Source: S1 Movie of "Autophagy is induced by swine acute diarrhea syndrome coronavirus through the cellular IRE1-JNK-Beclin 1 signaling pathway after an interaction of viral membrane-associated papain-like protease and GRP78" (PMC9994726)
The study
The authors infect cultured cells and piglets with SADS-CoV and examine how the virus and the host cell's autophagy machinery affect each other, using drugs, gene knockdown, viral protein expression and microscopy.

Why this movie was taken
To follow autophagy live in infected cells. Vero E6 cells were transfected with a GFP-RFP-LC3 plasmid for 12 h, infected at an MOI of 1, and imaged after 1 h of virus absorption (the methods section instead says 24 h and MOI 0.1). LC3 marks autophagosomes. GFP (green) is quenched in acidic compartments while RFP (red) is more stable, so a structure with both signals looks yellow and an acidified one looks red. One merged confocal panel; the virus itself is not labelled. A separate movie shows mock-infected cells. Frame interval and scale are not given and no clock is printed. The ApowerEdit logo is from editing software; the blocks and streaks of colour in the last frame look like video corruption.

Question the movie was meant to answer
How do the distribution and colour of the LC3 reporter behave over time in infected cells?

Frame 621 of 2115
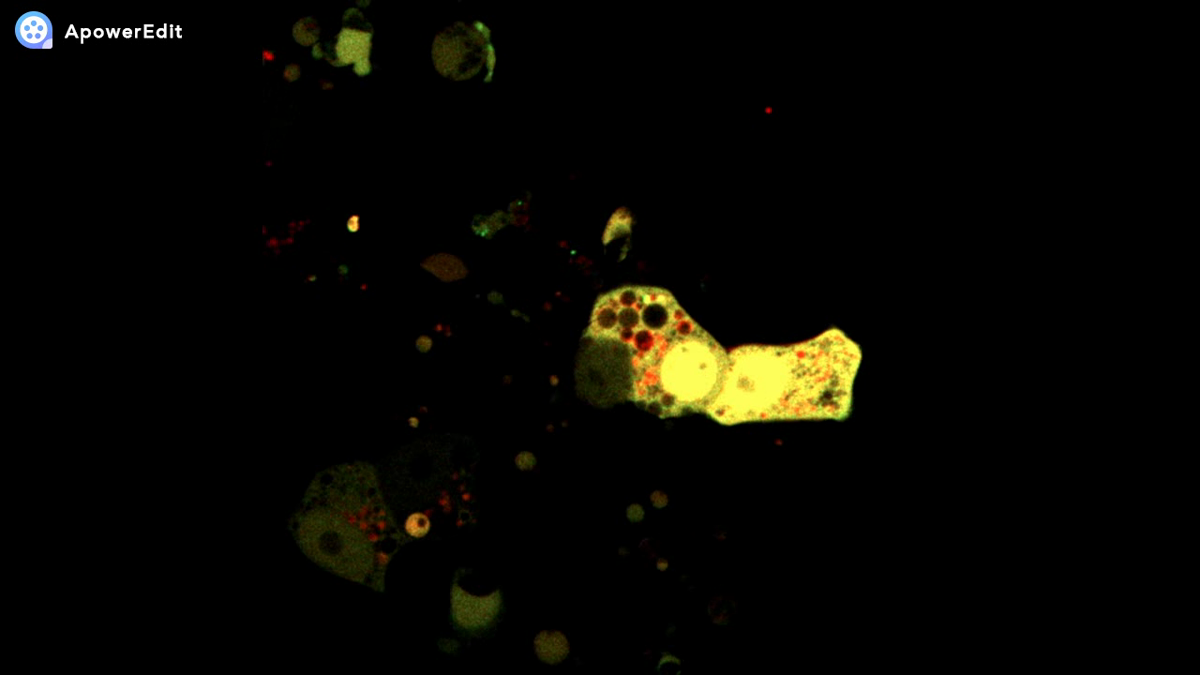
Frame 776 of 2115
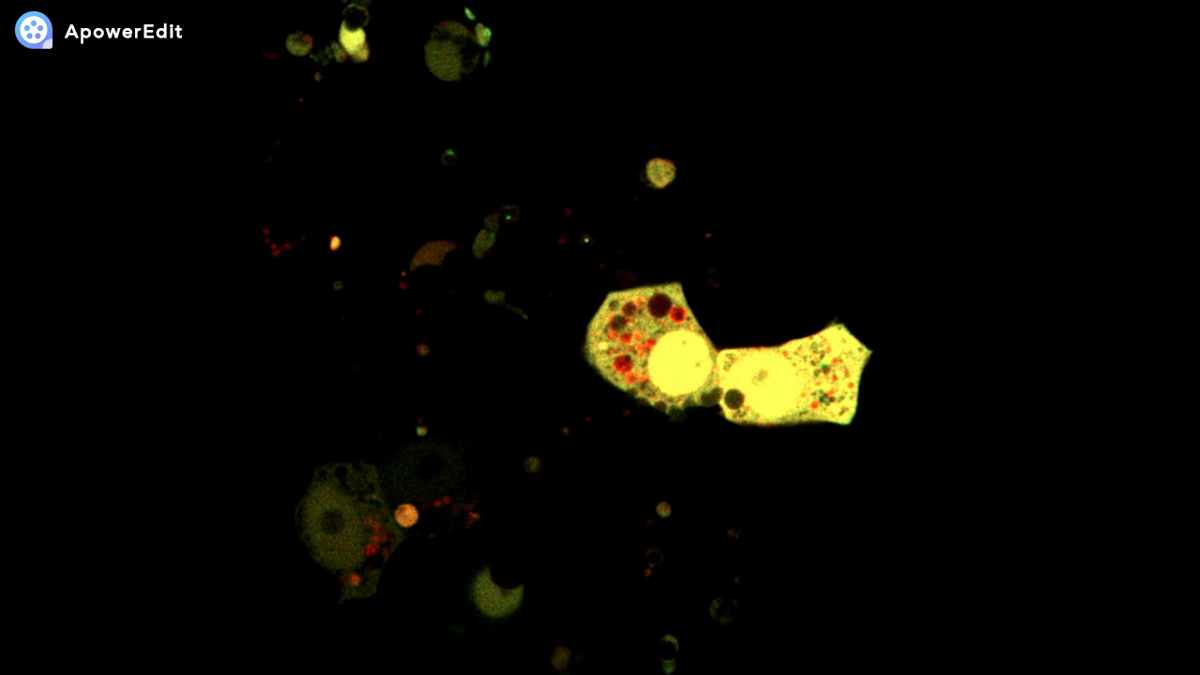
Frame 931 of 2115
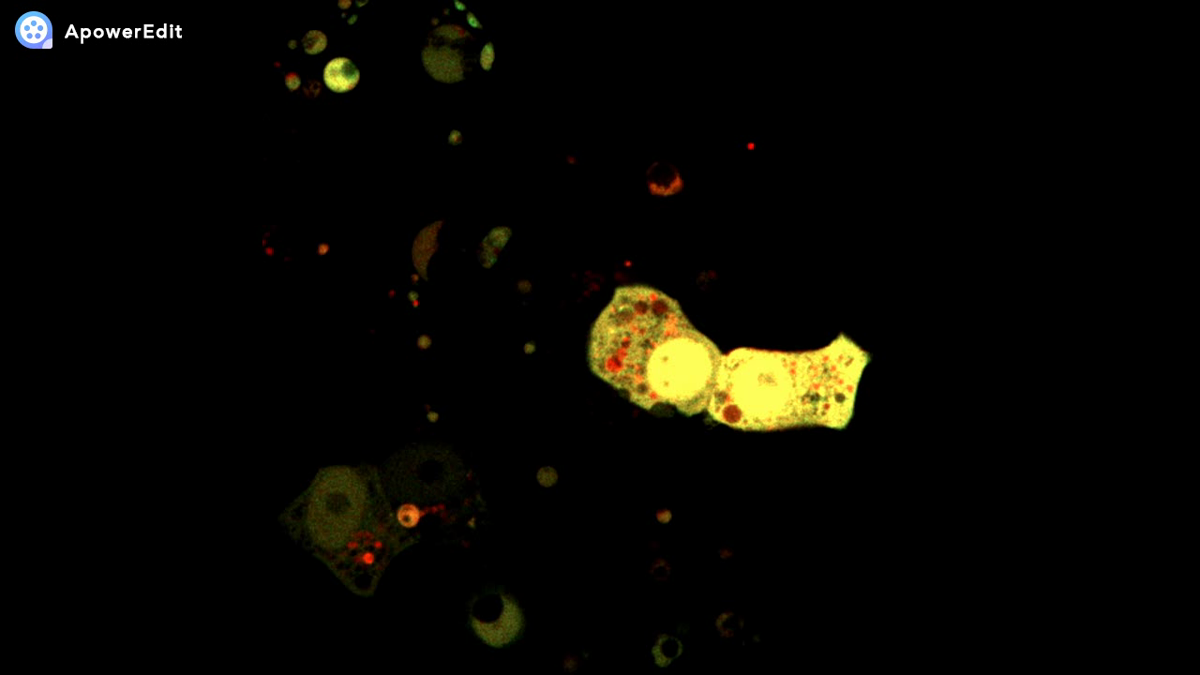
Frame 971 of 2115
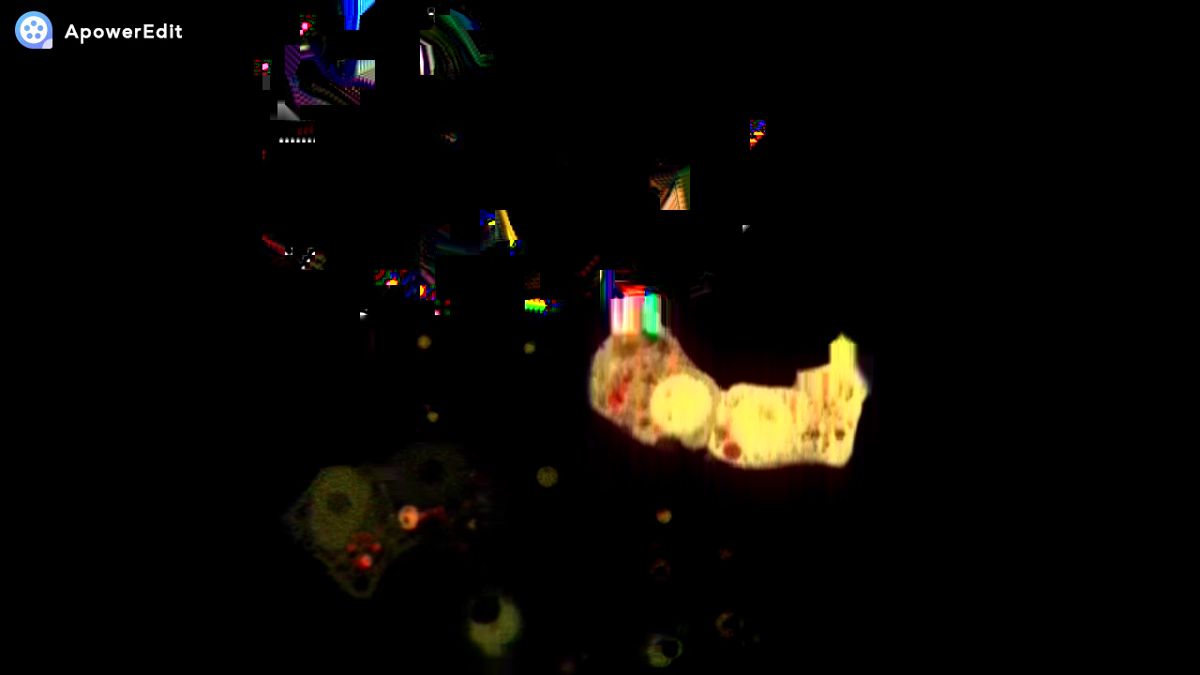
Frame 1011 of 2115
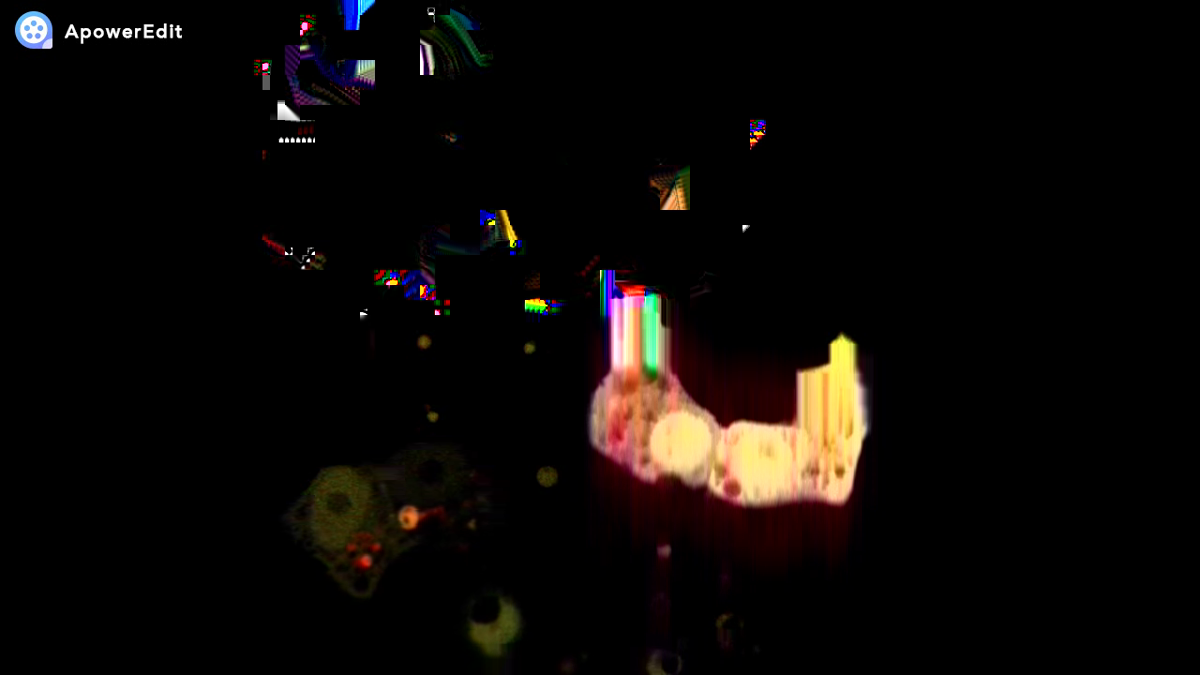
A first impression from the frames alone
Debris wedged into a cell-cell junction appears inside the cell, then gains RFP after a delay. Weakly labelled debris sits in the junction around 745. A round compartment is inside the right cell by 776 and a second by 780. They stay dark or weak for tens of frames, and the larger is clearly RFP-filled only near 922-931. Its RFP then looks stronger than that of the debris at entry, so the host probably delivered reporter by fusing its own autolysosomes or conjugating LC3 to the phagosome, and simple quenching of corpse GFP is not enough. This is a possible view of uptake, delay and maturation in a non-professional phagocyte through a loosening junction. A single plane cannot exclude an indentation at first.

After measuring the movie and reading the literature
Swallowed debris turns red inside a neighbouring cell
In one infected-culture movie, a kidney cell takes in two pieces of dim debris beside its contact with another cell; red, acid-type vesicles appear on the edge of both, and one of the two later turns evenly red inside, a single event best explained by host vesicles emptying into it.

What cannot be settled comes first. There is one optical plane, no membrane, lysosome or pH marker, and a saturated host cell. The decisive event, an interior turning evenly red, was seen in one of two compartments at this junction and in one of five compartments tracked in the movie. I therefore claim it for one compartment only.

The reported sequence is real. Dim debris lies beneath the left bright cell. One piece sits between the two cells at 741-753, indents the right cell at 757-761 and is a round body surrounded by its cytoplasm at 765. A second follows at 773-781.

The first compartment begins near the brightness of the debris (R 59, G 49, against about 42 in each). GFP-poor red caps appear on its rim from 785-793 and come and go until 905. Such caps are rare on random rings in the same cytoplasm (3 of 90 reach the 0.17 level), and the second compartment has them too. The centre averages R 72, G 45 over 813-901. From 905-913 it is evenly red, R 146, G 48, at similar size. Blur from cytoplasm cannot explain this: red normally tracks green as the object drifts, and afterwards lies more than six standard deviations off that line.

Quenching of corpse GFP would not raise red. Delivery from host autolysosomes is the simplest account, at about 65%. Three measurements weaken it. Caps also vanished at 817-829, 845-849 and 865-869 without any fill. The second compartment did not fill before the file corrupts at about 935. Left-cell compartments show only small steps, or a slow gain. A red vesicle above the lumen, or a swap of vacuoles, remains possible. LC3 conjugation to the phagosome membrane is neither shown nor excluded, and nothing shows that the junction was loosening.

The mock movie has no corpses, so it cannot test repetition; one dark vacuole there looked unfilled whenever visible. The delay, 2-2.5 h, rests on matching Fig 4E stills by eye.

The paper interprets red vacuoles as autophagosome maturation, and I found no engulfment in the passages read, in Fig 4E or in Fig 8. In worms, LC3 puncta gather on corpse phagosomes and red signal then fills them (PMC8769646); mouse fibroblasts put LC3 on corpse phagosomes (PMC5813257). This is a new case of a known kind. Its use is cautionary: here at least one large red LC3 vacuole began as debris at the cell's edge.

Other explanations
1. Red cap lying directly above or below the lumen. Cytoplasm blur is excluded by the R-G line, but a GFP-poor vesicle over the centre would not raise G. The red is even and stays for the remaining 4-5 images. About 12%.
2. Another, already red vacuole takes A's place at 905-913. Position and size are continuous, but sampling is coarse and the view shifts. About 8%.
3. LC3 conjugation to the phagosome membrane (LAP/CASM) as sole cause. It labels the outer membrane, not the lumen; rims in the less saturated left cell peak with R above G (R 174-196, G 140-154), not GFP-bright. Untestable in the saturated right cell; it may coexist. About 8%.
4. A remains an indentation open to the medium. Possible at 757-765, unlikely later. No z-stack. About 4%.
5. Quenching of corpse GFP alone. G is unchanged while R rises from 72 to 146. About 2%; it may explain early R/G drift.
6. Codec or display artefact: corruption begins after about 933, nuclei steady to 929. About 1%.

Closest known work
Nearest, passages opened: PMC8769646, C. elegans. mCherry::LGG (LC3) puncta gather on phagosomes holding apoptotic cells, then signal enters the lumen and rises over 10-fold in 60 min; GFP versions stay on the surface. Same: puncta on the rim, then lumenal red, read as fusion. Differs: worm embryos, autophagosomes, gradual gain, replicated.
PMC5813257 (passages opened): MEFs engulf apoptotic cells and put GFP-LC3 on the corpse phagosome through the ATG16L1 WD40 domain. Differs: membrane signal, no lumenal fill in the passages read.
PMC11390485 (passages opened): hair-follicle stem cells clear corpses; no LC3 result in the passages returned.
Abstracts only: PMC11581207 (LGG-2 inside a phagolysosome independently of autophagosome formation), PMC10837083 and PMC5158079 (epithelial efferocytosis).
Left as new: one example in a Vero E6 culture exposed to a coronavirus, with GFP-poor caps before one abrupt fill.

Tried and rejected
My earlier wording that caps stay docked for an hour or more is withdrawn: the full series shows them coming and going. So is the use of cap loss at 913 as evidence of fusion. Automatic tracking of A failed at 821-849 and was replaced by hand-seeded centres. R rises at 805-809 (A) and 917 (B) were rejected as fills because G rose too and the state did not last. Summed R-G is weak evidence: single cytoplasm spots range from about 70 to 25,000. The left-cell compartment P_big gains red slowly (R about 20 to 55, G at or below about 10, frames 665-800), a weaker and different pattern. A GFP ring could not be tested in the saturated cell.

